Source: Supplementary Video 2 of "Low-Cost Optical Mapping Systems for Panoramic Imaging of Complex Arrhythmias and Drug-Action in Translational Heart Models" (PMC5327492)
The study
The authors build inexpensive camera systems for imaging electrical activity over the outer surface of isolated, Langendorff-perfused hearts, and test them in pig and rabbit hearts.

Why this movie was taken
It tests the four-camera system on an isolated heart from a Large White pig (17–20 kg) during ventricular fibrillation. The heart is loaded with the voltage dye di-4-ANEPPS and perfused with 10 µM blebbistatin to reduce contraction. Four panels, CAM1 to CAM4 from left to right, show the same heart at the same time from viewpoints 90° apart (by figure order probably anterior, left lateral, posterior and right lateral). Colour is normalised transmembrane voltage fluorescence, on a scale apparently running from dark red (low) to bright yellow (high); the direction relative to depolarisation is not stated. Ventricles and atria are both in view. The cameras record 120 × 160 superpixels at 400 frames per second; playback speed is not stated, and there is no printed clock or scale bar.

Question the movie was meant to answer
How is electrical activity distributed over the heart surface during ventricular fibrillation, and how does it change over time in each view?

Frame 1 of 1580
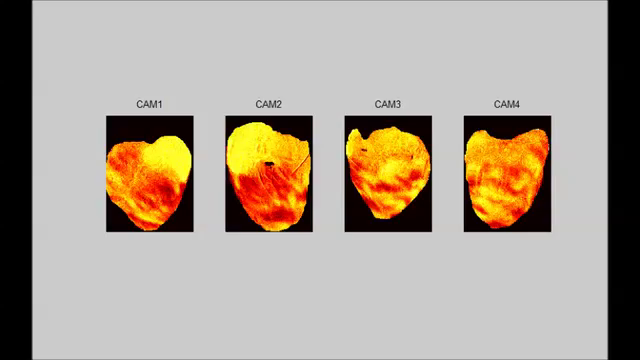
The pig heart is a sheet-like network of electrically coupled muscle cells. Normally the sinus node excites the atria, the AV node delays the impulse, and the Purkinje fibres then activate the ventricles almost together. Sodium current drives each upstroke, gap junctions pass it on, and refractory tissue behind the front stops it turning back. In fibrillation, fronts break and re-enter tissue that has recovered, so the ventricles no longer act as one pump. Here di-4-ANEPPS in the cell membranes reports voltage, and blebbistatin limits contraction by inhibiting myosin, so the four views can show how activity is spread around the epicardium.

The ventricles are already electrically divided: alternating bands and patches of high and low signal lie across the ventricular walls in all four views, so neighbouring regions are at different phases of their action potentials. High signal can be read as depolarised, because in the study's paced recording of what looks like the same heart it spreads from the stimulated spot. In contrast, a rounded lobe at the base, probably the left atrial appendage, is almost uniformly depolarised in CAM1 and CAM2, with a sharp edge against the ventricle. That fits atrial muscle being insulated from the ventricles by the fibrous AV ring, with the whole lobe inside one action potential, although normalisation of weak signals could also flatten it. One frame cannot show direction of travel or re-entry.

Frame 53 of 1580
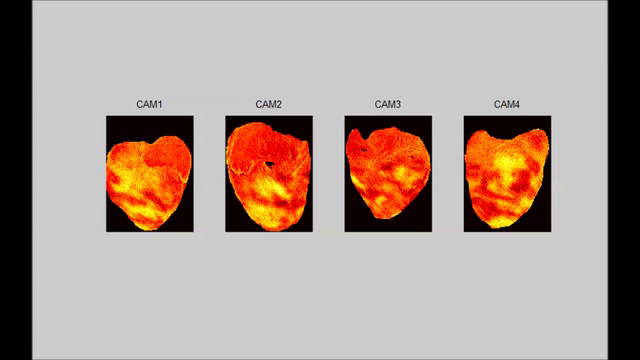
The atria and ventricles follow separate electrical courses. The atrial muscle repolarises: its signal falls smoothly, passing half-way near frame 23 at the base in CAM2, frame 37 in the body of the appendage and frame 42 at its tip, with no new front crossing it. So gradual a fall, starting at the base and ending at the tip, is how recovery looks when it follows an earlier wave along the same path. A bright line appearing along the lobe's edge suggests slight residual contraction despite blebbistatin, which may distort the decline a little.

Meanwhile, the ventricular muscle changes piece by piece. In CAM1, muscle below the appendage depolarises by about frame 25 and is recovering by frame 52, while the apex does the reverse. CAM2's wall becomes mostly depolarised by about frame 34 and then starts to recover, while CAM3 goes from mostly high to mostly low. Near the base in CAM3, a low patch forms and then gives way to higher signal; in CAM4, the mid-wall dips and then brightens. Regions are therefore cycling out of step, as expected when several wavefronts share the ventricles. No complete rotation is traceable, so re-entry remains an inference.

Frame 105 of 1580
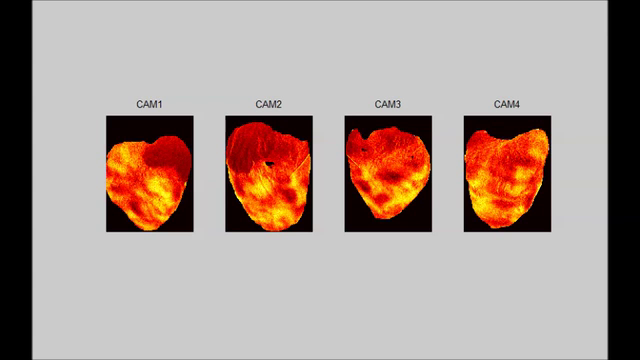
The ventricles re-excite within this interval while the atrial muscle continues one long decline. In CAM2, the mid-ventricular wall falls from high to low and then regains broad high signal, with 54 to 57 frames between successive depolarisations below the lobe. Each movie frame is 1.25 ms, because the paced recording of this heart, driven every 400 ms, repeats every 321 frames, so the muscle here re-fires about every 70 ms. Such quick return requires very short action potentials, with sodium channels recovering just in time for another front.

In CAM1, high signal appears in the ventricular wall below the appendage, near its outer edge, then spreads toward mid-wall as low patches form nearer the apex. A high area appears below the lobe in CAM2 at about the same time, so the two views may share one front. In CAM3, a high central patch expands, then breaks up, but no closed circuit is traceable.

The atrial lobe reaches its lowest signal yet without re-exciting although ventricular fronts pass just below it, supporting its local separation from the ventricles. Late repolarisation fits, though slow movement could contribute.

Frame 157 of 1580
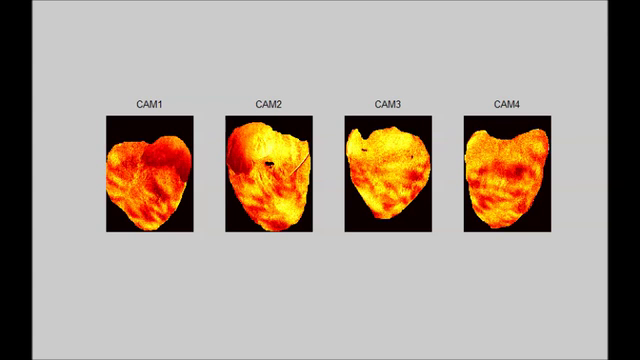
The atria now fire as one organised wave while the ventricles keep fibrillating. The posterior base in CAM3 depolarises first, near frame 121, followed within about 6 frames by the adjoining base in CAM2. The wave then crosses the appendage from its body toward its free end, which has only partly risen in CAM1. A strip at the upper posterior edge of CAM4, probably right atrium, depolarises about 27 frames (34 ms) after the posterior base, so that part of the right side follows rather than leads.

Rested atrial muscle has recovered sodium channels, so gap-junction current can probably carry the upstroke onward without breaking. The source is not visible, but there is a strong candidate. In the paced recording of what looks like the same heart, every ventricular stimulus is followed about 204 ms later by an atrial wave along this same route. Impulses from the fibrillating ventricles may therefore be climbing back through the AV conduction system.

Ventricular muscle below still shows shifting, broken bands: CAM1 falls to mostly low signal with narrow high streaks, CAM3 becomes mostly high, and low patches cross CAM4's mid-wall. The atrial wave does not visibly organise them, consistent with the fibrous ring's insulation and a ventricle already being excited by fibrillation.

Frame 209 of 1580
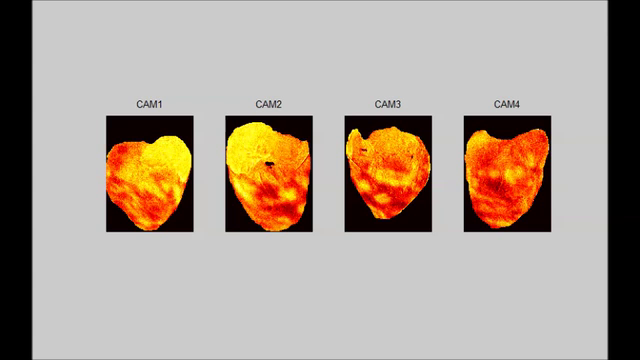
The atrial wave finishes crossing the appendage, and its muscle then holds depolarised. In CAM1 and CAM2 the lobe goes from low to fully high in about 15 to 20 frames (roughly 20 to 25 ms), then stays high and fades only slightly. A fast rise and slow decline is the shape of an action potential: sodium current spreads the upstroke, and calcium current probably sustains the plateau. The base in CAM3 and the adjoining base in CAM2, which fired first, dim first, so recovery appears to follow activation order.

Ventricular muscle directly under the lobe is low in CAM2 while the lobe is at its peak, so the atrial wave does not cross there. In CAM1, a high band hooks around a low patch below the appendage, which then fills in. A front curving around recovering muscle would do this, but no closed circuit appears. CAM3 and CAM4 fall to mostly low signal with scattered high islands, so those walls are largely repolarising while parts of CAM1 re-excite.

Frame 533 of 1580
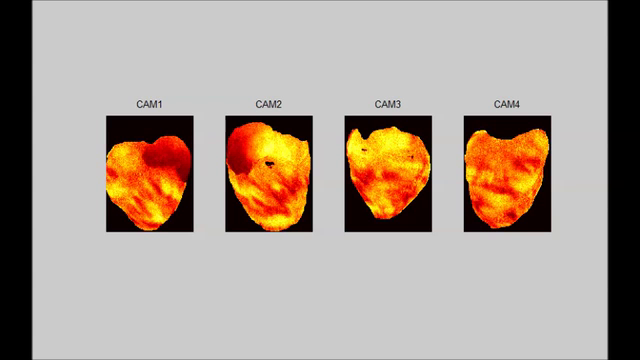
The atria have recovered fully, rested, and are now firing again. The appendage is low by frame 325 and stays evenly low in CAM1 and CAM2 through frame 481. This steady floor fits resting potential held by potassium conductance and weakens drift as an explanation for the earlier decline. The new wave rises at the posterior base in CAM3 near frame 500, reaches the adjoining base in CAM2 a few frames later, then enters the appendage and just reaches its CAM1 face. It repeats the earlier route, so it probably has the same source or entry path.

The waves are about 375 frames apart (0.47 s). The preceding gap was probably much shorter, since the lobe was already depolarised at frame 1, so the atrial rhythm seems irregular. Uneven spacing along one fixed entry path is what an AV node would produce if it passed only some of the many fibrillation impulses reaching it from below, though an irregular atrial source is not excluded.

Ventricular fibrillation persists: muscle below the lobe in CAM2 depolarises five more times between frames 271 and 529, at intervals of 60 to 69 frames (75 to 86 ms). Broken bands remain in every view, so neither atrial rest nor firing visibly organises the ventricles.

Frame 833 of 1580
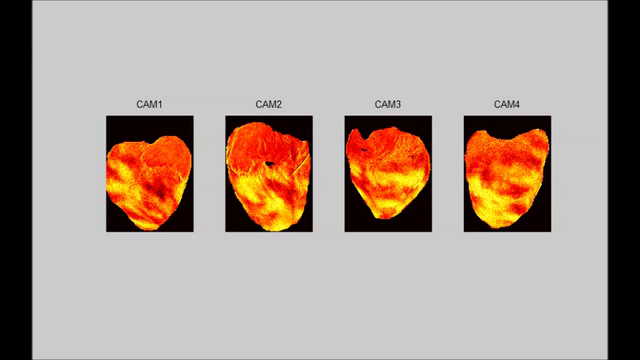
Part of the ventricular muscle now sustains a circuit, while the atria recover, rest, fire a third time and are again well into repolarisation. On the probable right ventricular wall, where CAM1 and CAM4 overlap, fronts pass clockwise round a fixed spot, returning about every 76 frames (95 ms) for some three turns before the pattern weakens near frame 800. Both cameras show it independently, which favours functional re-entry: the front keeps finding muscle that has just recovered. The surface view cannot show what the circuit does inside the wall.

The appendage is low by about frame 677. The posterior base fires near frame 710, and the lobe is fully depolarised by about 766. The repeated route again favours a common entry path. This wave follows the last by about 210 frames (0.26 s), little more than half the previous gap. In isolated pig hearts stained with this dye, sinus cycles averaged about 0.61 to 0.66 s (PMC9579492), so the sinus node is an unlikely driver; retrograde conduction from the ventricles, or an atrial focus, fits better.

The lobe repolarises sooner this time: half-height duration in CAM1 falls from about 112 to 98 ms, as restitution predicts after shorter rest. Bright lines around its margin suggest weak contraction, which may distort that decline. Ventricular muscle below the lobe is high in CAM2 both when the lobe rests (703) and at its peak, so no fixed phase relation shows there.

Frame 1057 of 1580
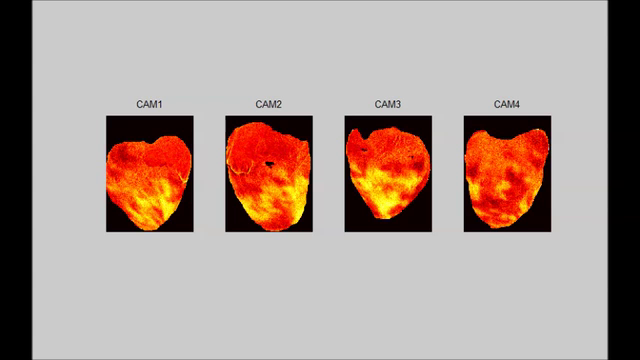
The atria complete one more cycle and are late in repolarisation again, while the ventricles go on fibrillating. The appendage rests low by frame 908. By 945 a front has lit the base in CAM3 and adjoining CAM2 and is entering the lobe, which is fully high by 982. This follows the third wave by about 210 frames (0.27 s), matching the previous gap. The earlier 375-frame pause is less than double, so one missed beat of a steady clock does not fit exactly. At over 220 beats per minute, the atria are far above usual sinus rates in isolated pig hearts, so fibrillation impulses filtered upward by the AV node remain the likelier source.

Bright lines at the lobe's margin are absent at rest and peak but return during repolarisation, as weak calcium-driven contraction lagging the upstroke would produce.

In CAM2, ventricular muscle under the lobe is high before the front arrives and low at the lobe's peak, so excitation crosses the AV groove there in neither direction; any link must run through the deeper conduction system. Broken bands persist in all views. In CAM4, the clockwise circuit is no longer complete, but lower on the same wall fronts keep passing anticlockwise round a second spot about every 76 frames. The path holds only close to that spot, so slow conduction along a line of block could look similar.

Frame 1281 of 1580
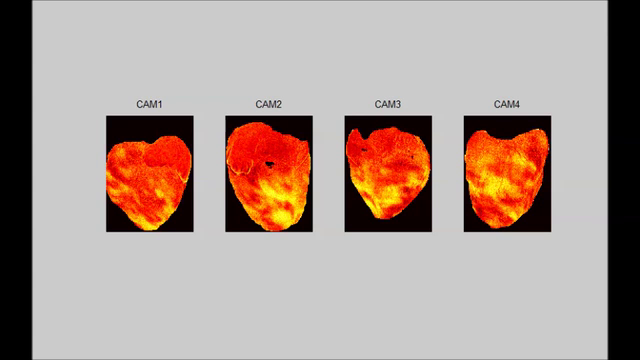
The atria go through a fifth organised cycle, entering along the same route, while the ventricles stay in fibrillation. The appendage rests evenly low through frame 1132. By 1169 the base is depolarised in CAM3 and adjoining CAM2 while the appendage still waits; by 1206 the lobe is fully high. At 1244 that base has dimmed while the lobe remains high, so recovery again follows activation order.

This wave follows the fourth by about 225 frames (0.28 s), a little longer than the two gaps before it. The early 375-frame pause falls short of two such intervals. Slightly varying gaps with one longer pause fit an AV node whose slow, rate-dependent conduction passes roughly every third fibrillation impulse and occasionally blocks more, although an atrial focus with exit block would look similar. The probable right atrial strip in CAM4 again depolarises about 29 frames (roughly 35 ms) after the posterior base, which also argues against a sinus origin, as far as that strip represents the right atrium.

Ventricular muscle below the lobe is high in CAM2 while the atria rest, and broken bands persist in every view. Fibrillation has neither organised nor died out.

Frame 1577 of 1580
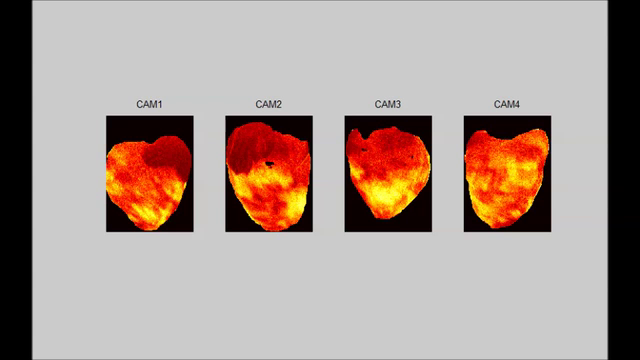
The atria complete a sixth organised cycle and return to rest, while the ventricles remain in fibrillation to the end. After resting low at 1369, the appendage is invaded from the already depolarised base in CAM2 at 1395 and is fully high by 1421. Its slow repolarisation lasts until about 1551, with bright margin lines returning midway, as weak contraction would produce.

This wave follows the fifth by about 222 frames (0.28 s). Successive gaps of about 210, 212, 225 and 222 vary without steadily lengthening, so a slowing pacemaker is not needed. A constant posterior entry, a rate far above the sinus range and slightly uneven gaps continue to favour retrograde conduction out of the fibrillating ventricles, but no frame shows the AV node itself.

In CAM2, high signal lies below the base at 1447 and at mid-wall by 1473, but earlier atrial beats lacked this sequence, so coincidence is likelier than AV conduction. In CAM3, a low patch near the apex, bordered by high signal at 1551, is re-excited by 1577. On the probable right ventricular wall in CAM4, fronts again pass clockwise round the spot used earlier, for about two turns up to frame 1480. Staggered recovery probably gives fronts somewhere to go, and the same piece of muscle can host a circuit more than once.

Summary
The atria and ventricles of this pig heart run in different rhythms that are probably linked. Each movie frame is 1.25 ms, as the paced recording of this heart (400 ms cycle) repeats every 321 frames, so the movie lasts about 2 s. High signal is depolarised, because in that recording it spreads from the stimulated spot. The atria, starting depolarised, conduct six organised waves, crossing the appendage near frames 163, 538, 751, 961, 1186 and 1408. Each enters at the posterior base seen in CAM3 and CAM2, reaches the far tip of the lobe some 55 to 60 ms later, and gives way to slow repolarisation and rest.

The ventricles fibrillate from frame 1 to 1577. Their muscle re-excites typically every 66 to 78 frames (80 to 100 ms), faster below the appendage (about 60 frames, 75 ms), while neighbouring regions remain out of step. Sodium current and gap junctions would carry these fronts; uneven recovery probably breaks them. The order is not all lost: on the probable right ventricular wall, fronts circle one spot clockwise about every 95 ms for several turns until near frame 800, seen in both CAM1 and CAM4, and again late in the movie. This is consistent with re-entry.

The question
Largely answered for the surface. Ventricular activity is split into shifting bands and patches in all four views at every stage, as frames 1, 105, 533, 1057 and 1577 show. No view stops or fuses into one ventricular beat, and all four share a dominant rate near 10 to 12 Hz. Within this, apparent circuits form, last several turns and fade. The atria differ: they are organised, with long rests (frame 533 catches a wave entering). What the circuits do inside the wall, and which of them drives fibrillation, is not resolved.

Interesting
First, the atria are probably driven from below. Their gaps are 0.26 to 0.28 s with one pause of 0.47 s, whereas sinus cycles in isolated pig hearts averaged about 0.61 to 0.66 s (PMC9579492). In the paced recording, every ventricular stimulus is followed 204 ms later by an atrial wave along the same route. The gaps equal roughly three ventricular cycles, as expected if the AV node passes about one impulse in three and sometimes blocks more. An atrial focus is the main alternative. The rate and route are firm, the cause is not; a His-bundle electrogram or AV-node ablation during fibrillation would test it.

Second, ventricular stripes below the appendage tilt consistently around frames 470 to 740, the more apical muscle firing 27 to 33 frames (about 35 to 40 ms) after the basal, then change slope. Fronts may briefly repeat a base-to-apex path before their source or direction changes. I am moderately sure of the local pattern, but one line cannot give true direction. Whole-surface maps joined across the four views would show whether these stripes are the arms of a circuit.

Third, the atrial action potential after the long pause is longer at every site compared: at half height about 112 ms against 94 to 101 ms on the CAM1 face of the lobe, and 135 against 112 to 120 ms at the base. This suggests restitution: fuller recovery of channels and calcium handling lengthens the next response. Confidence is moderate, because there is one long pause and contraction may distort repolarisation. Pacing at varied intervals with motion-corrected, ratiometric recording would test it.

